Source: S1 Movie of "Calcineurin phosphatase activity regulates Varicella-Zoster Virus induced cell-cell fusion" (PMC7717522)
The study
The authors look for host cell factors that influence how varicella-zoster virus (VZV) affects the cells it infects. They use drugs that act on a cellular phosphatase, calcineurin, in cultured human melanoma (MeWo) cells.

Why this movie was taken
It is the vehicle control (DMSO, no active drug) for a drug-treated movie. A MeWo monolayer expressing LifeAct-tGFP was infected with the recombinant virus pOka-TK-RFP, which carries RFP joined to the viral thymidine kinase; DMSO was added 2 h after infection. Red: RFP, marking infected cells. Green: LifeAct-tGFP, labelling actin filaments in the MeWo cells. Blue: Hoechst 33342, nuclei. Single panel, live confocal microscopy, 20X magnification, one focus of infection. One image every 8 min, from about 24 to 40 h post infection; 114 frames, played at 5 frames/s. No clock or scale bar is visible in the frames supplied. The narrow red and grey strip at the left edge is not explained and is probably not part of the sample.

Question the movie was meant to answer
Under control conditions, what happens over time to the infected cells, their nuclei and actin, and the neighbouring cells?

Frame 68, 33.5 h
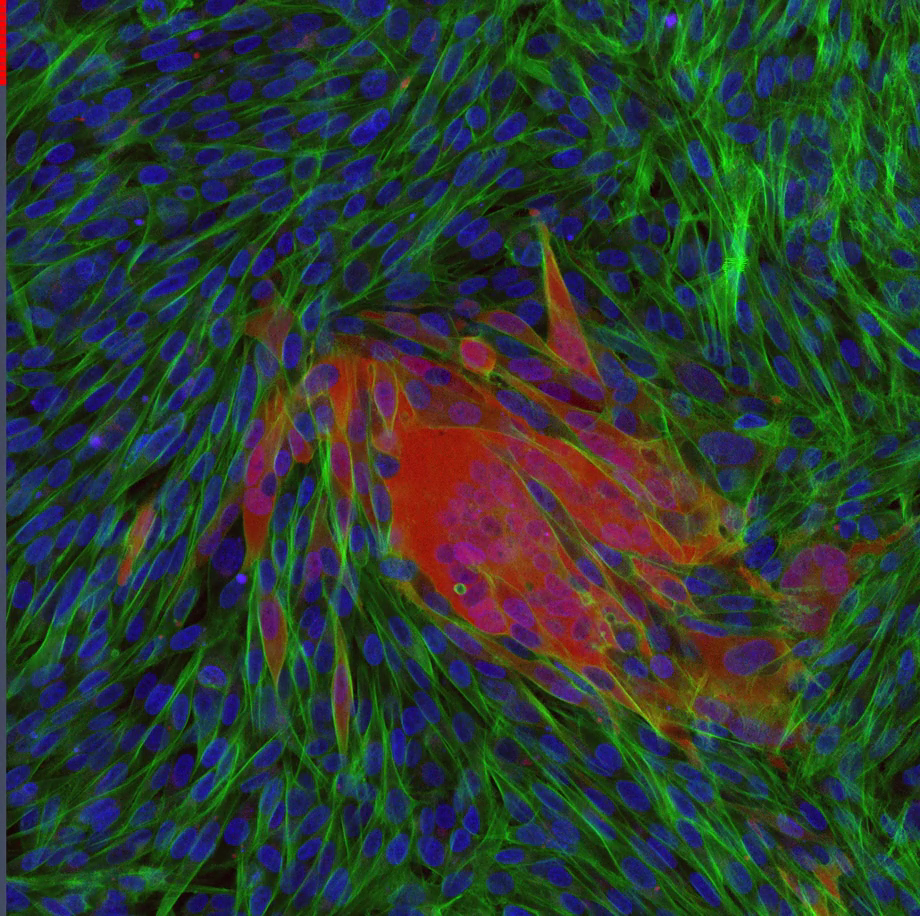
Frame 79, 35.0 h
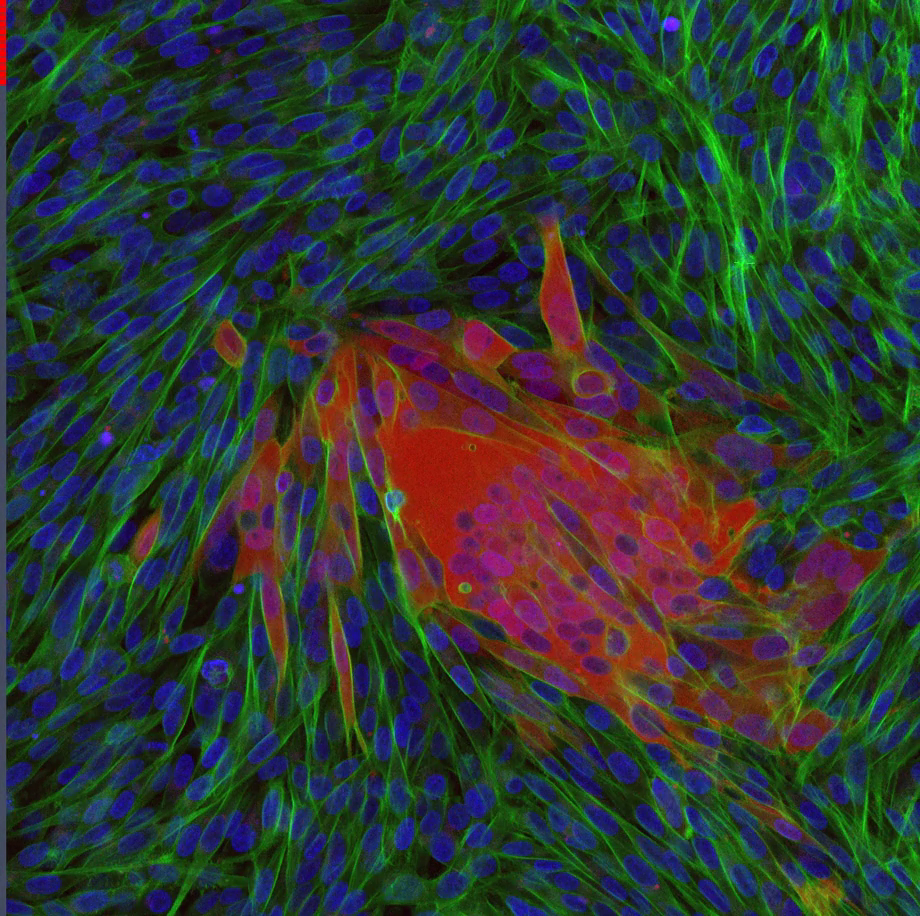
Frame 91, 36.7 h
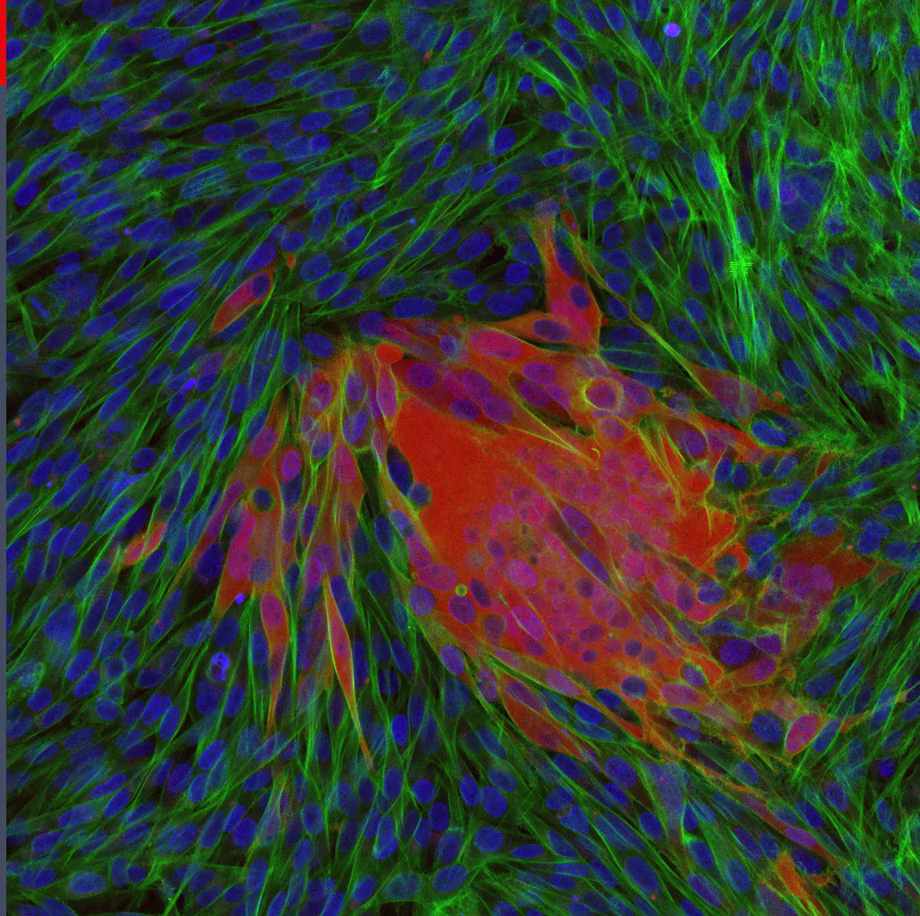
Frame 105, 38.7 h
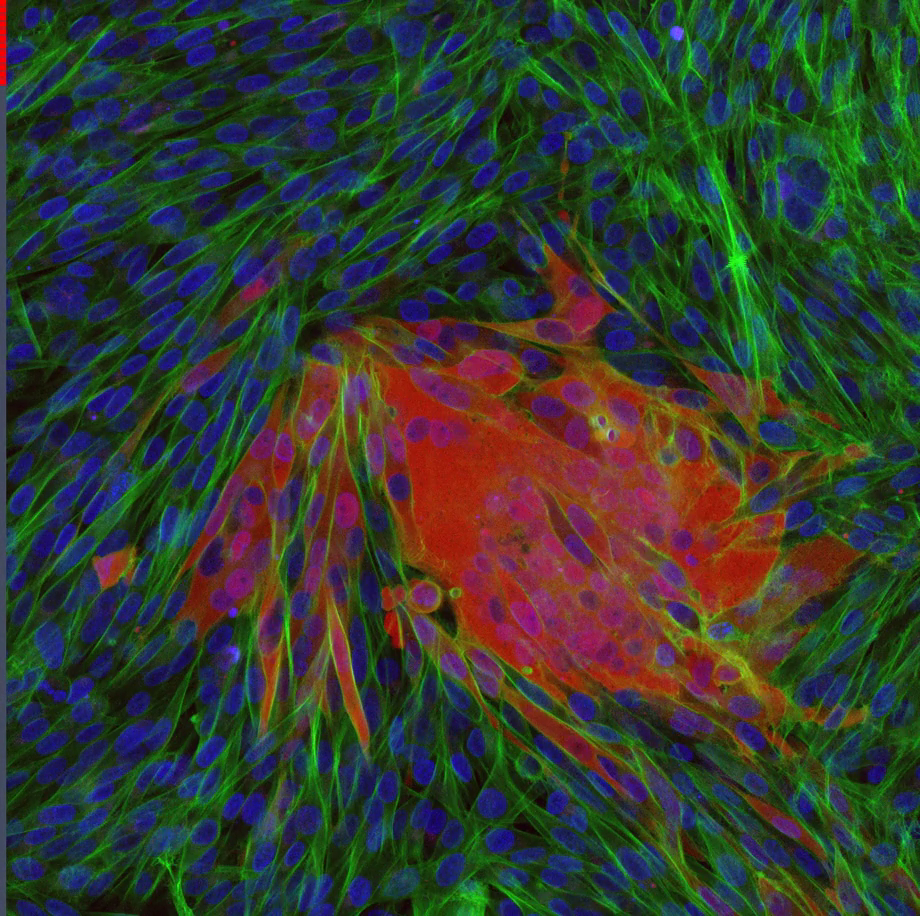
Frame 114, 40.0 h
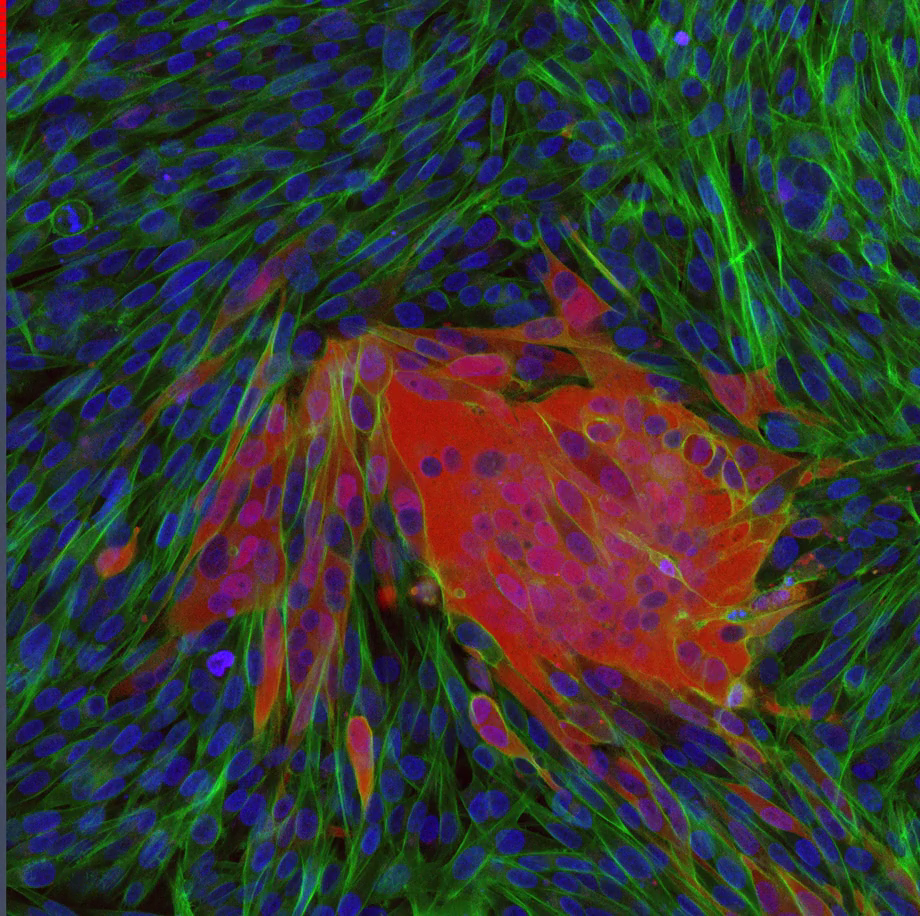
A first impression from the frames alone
Possible cell-in-cell structure: an actin-ringed round body forms among infected cells, then its contents shrink and split. Seen: near 34.5-34.9 h a round LifeAct ring appears next to or inside RFP-positive cells. It changes shape (a smaller double ring at 35.3 h, a single large ring at 35.8-36.7 h), then holds a bright slit-like body at 37.6 h, a compact body at 38.2 h and two small bright bodies at 38.7 h. The notes do not describe it. Known from other work: in entosis or engulfment, an inner cell is enclosed by a host cell, often pressing the host nucleus aside, and may then die and fragment. Inference: an infected cell or small syncytium may have internalised a neighbour rather than fused with it, which would be an alternative fate for cells bordering VZV syncytia. A rounded dying cell lying on top, or a large actin-coated vacuole, could look the same. Rings seen here at 39.0 h may belong to another cell.

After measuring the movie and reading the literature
Ringed cell stays alive among infected cells
In one patch of chickenpox-virus-infected cells, one infected cell slid in among its neighbours and rounded up in a bright actin shell that kept its nucleus and kept changing shape for nearly five hours; the movie cannot tell whether it was inside a neighbour, and signs that its contents stayed separate last only about an hour.

The first reader saw an actin ring appear among infected cells, then shrink and split, and suggested a cell-in-cell structure. What it would take to prove that, a z-stack, a membrane dye or photobleaching, is not available, so enclosure stays untested. What follows rests on one event, with no repeat in the one other movie.

The ring is real and holds a nucleus. It comes from an RFP-positive spindle cell that slid under or past the base of the wedge cell at about 33.7-34.2 h and rounded up among the nuclei of a small infected patch. From about 34.7 h to the end of the movie, nearly five hours, a bright LifeAct shell surrounds a Hoechst-positive nucleus.

The reader's ending needs correcting. The double rings are bleb-like lobes of one body. The ring narrows from 16.6 to 6.5 um by frame 105, when two small bodies are seen, but by frame 107 it is 13.8 um with a single nucleus inside. That is not fragmentation. It is either constriction that relaxes or a body moving through one focal plane; sharpness dips slightly in those frames.

Was its cytoplasm separate? For the first hour, probably. RFP just inside the ring exceeds that outside by at least 14 levels in 6 of 7 frames at 78-84; only 2% of 251 ordinary nuclei show this, and bleed-through is too small. After that the evidence weakens. The excess is largely gone from frame 86, negative in 6 of 6 frames at 100-105, where the small ring makes the measurement unreliable, and near zero later. A brighter bleb at 101-105 points the other way but has a simple optical explanation. Later partial fusion is quite possible.

Is it inside another cell? Unknown. Neighbouring nuclei are clear of the ring nucleus at 165 of 166 angles at frames 80-87, as if pushed aside, but at only 123 of 191 at 90-96. The neighbouring nucleus is not unusually indented. Rounded cells are common in both movies, and the nearest look-alike in S2 condenses and breaks up as a dying cell would.

The paper does not mention the event; Fig 6 stops at 30 hpi and Fig 7 shows plaques only. Entosis with blebbing, LifeAct-rich invading cells is known without virus. What is left is one candidate in a new setting.

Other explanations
(a) Rounded cell above, below or between infected cells, no enclosing host membrane: about 40%. For: rounded cells are common in both movies; the cell slid under or past the wedge cell; nuclei overlap or abut at about a third of angles at 90-96; Hoechst in the ring is lower at 85-86 and the profile collapses at 102-105, as if leaving the plane. Against: clear gaps at 165 of 166 angles at 80-87.
(b) Cell-in-cell (entosis-like): about 30%. For: shell, bleb-like lobes, crescent of nuclei, survival for hours. Against: no vacuole or host membrane seen, no z data, no unusual nuclear indentation.
(c) Fused, early or late, with an actin cage or leftover cortex round one nucleus in the syncytium: about 25%. For: ring often fits tightly round a nucleus; RFP difference largely gone from frame 86. Against: RFP excess at 78-85; brighter bleb at 101-105; lobes imply a pressurised cortex.
(d) Dying cell within the movie: under 5%. Nucleus is full-sized again at 107-114; S2 shows a likely dying cell for comparison.
(e) Actin-coated vacuole: under 2%. It contains a Hoechst-positive nucleus.

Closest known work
Nearest: PMC4091095 (opened in part): LifeAct imaging of entotic invasion in MCF10A cells; the invading cell blebs and forms an actin-rich rear. Same: LifeAct-rich cell with bleb-like lobes moving in on another. Differs: matrix-detached epithelial cells, two colours, no virus; blebs cycle in about 2 min, which 8 min frames cannot follow.
PMC5505699 (opened in part): cell-in-cell in adherent culture through mitotic rounding, with z-stacks. Same: rounded cell entering an adherent neighbour. Differs: epithelial, mitotic, no virus; the nucleus here looks interphase-like.
PMC10907354 (opened in part): review; crescent outer nucleus, large entotic vacuole, inner cells may live for hours and escape. Same: hours of survival, crescent-like nuclei. Differs: no visible vacuole here.
PMC6695441 (abstract only): non-professional phagocytosis in normal tissue cells.
PMC4038623 (opened in part): VZV gH cytoplasmic domain and syncytia; nothing on engulfment in the passages returned.
Left as new: only the setting, one candidate beside a VZV syncytium. Searches pairing VZV, herpesvirus, other viruses or syncytia with cell-in-cell, entosis or emperipolesis returned no VZV example, but cover open titles and abstracts only.

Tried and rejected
Death and fragmentation: rejected, the profile recovers. Empty vacuole: rejected, a nucleus is present. Several unrelated rings: rejected by following it frame by frame. Bleed-through as the source of the early RFP rim: too small. RFP rim as an ordinary feature of nuclei: rejected for frames 78-84 by 251 control nuclei. My earlier claim of about five hours without fusion: withdrawn, since the RFP difference is largely gone from frame 86. Ring-template detector: finds the target (592,387 at frame 80; 606,422 at frame 100) but finds uninfected rounded cells as often, so uninformative; a first version gave no output. Nuclear indentation as proof of enclosure: not exceptional. A second S1 ring near (575,590)-(605,655), frames 62-86: transient, not a repeat.

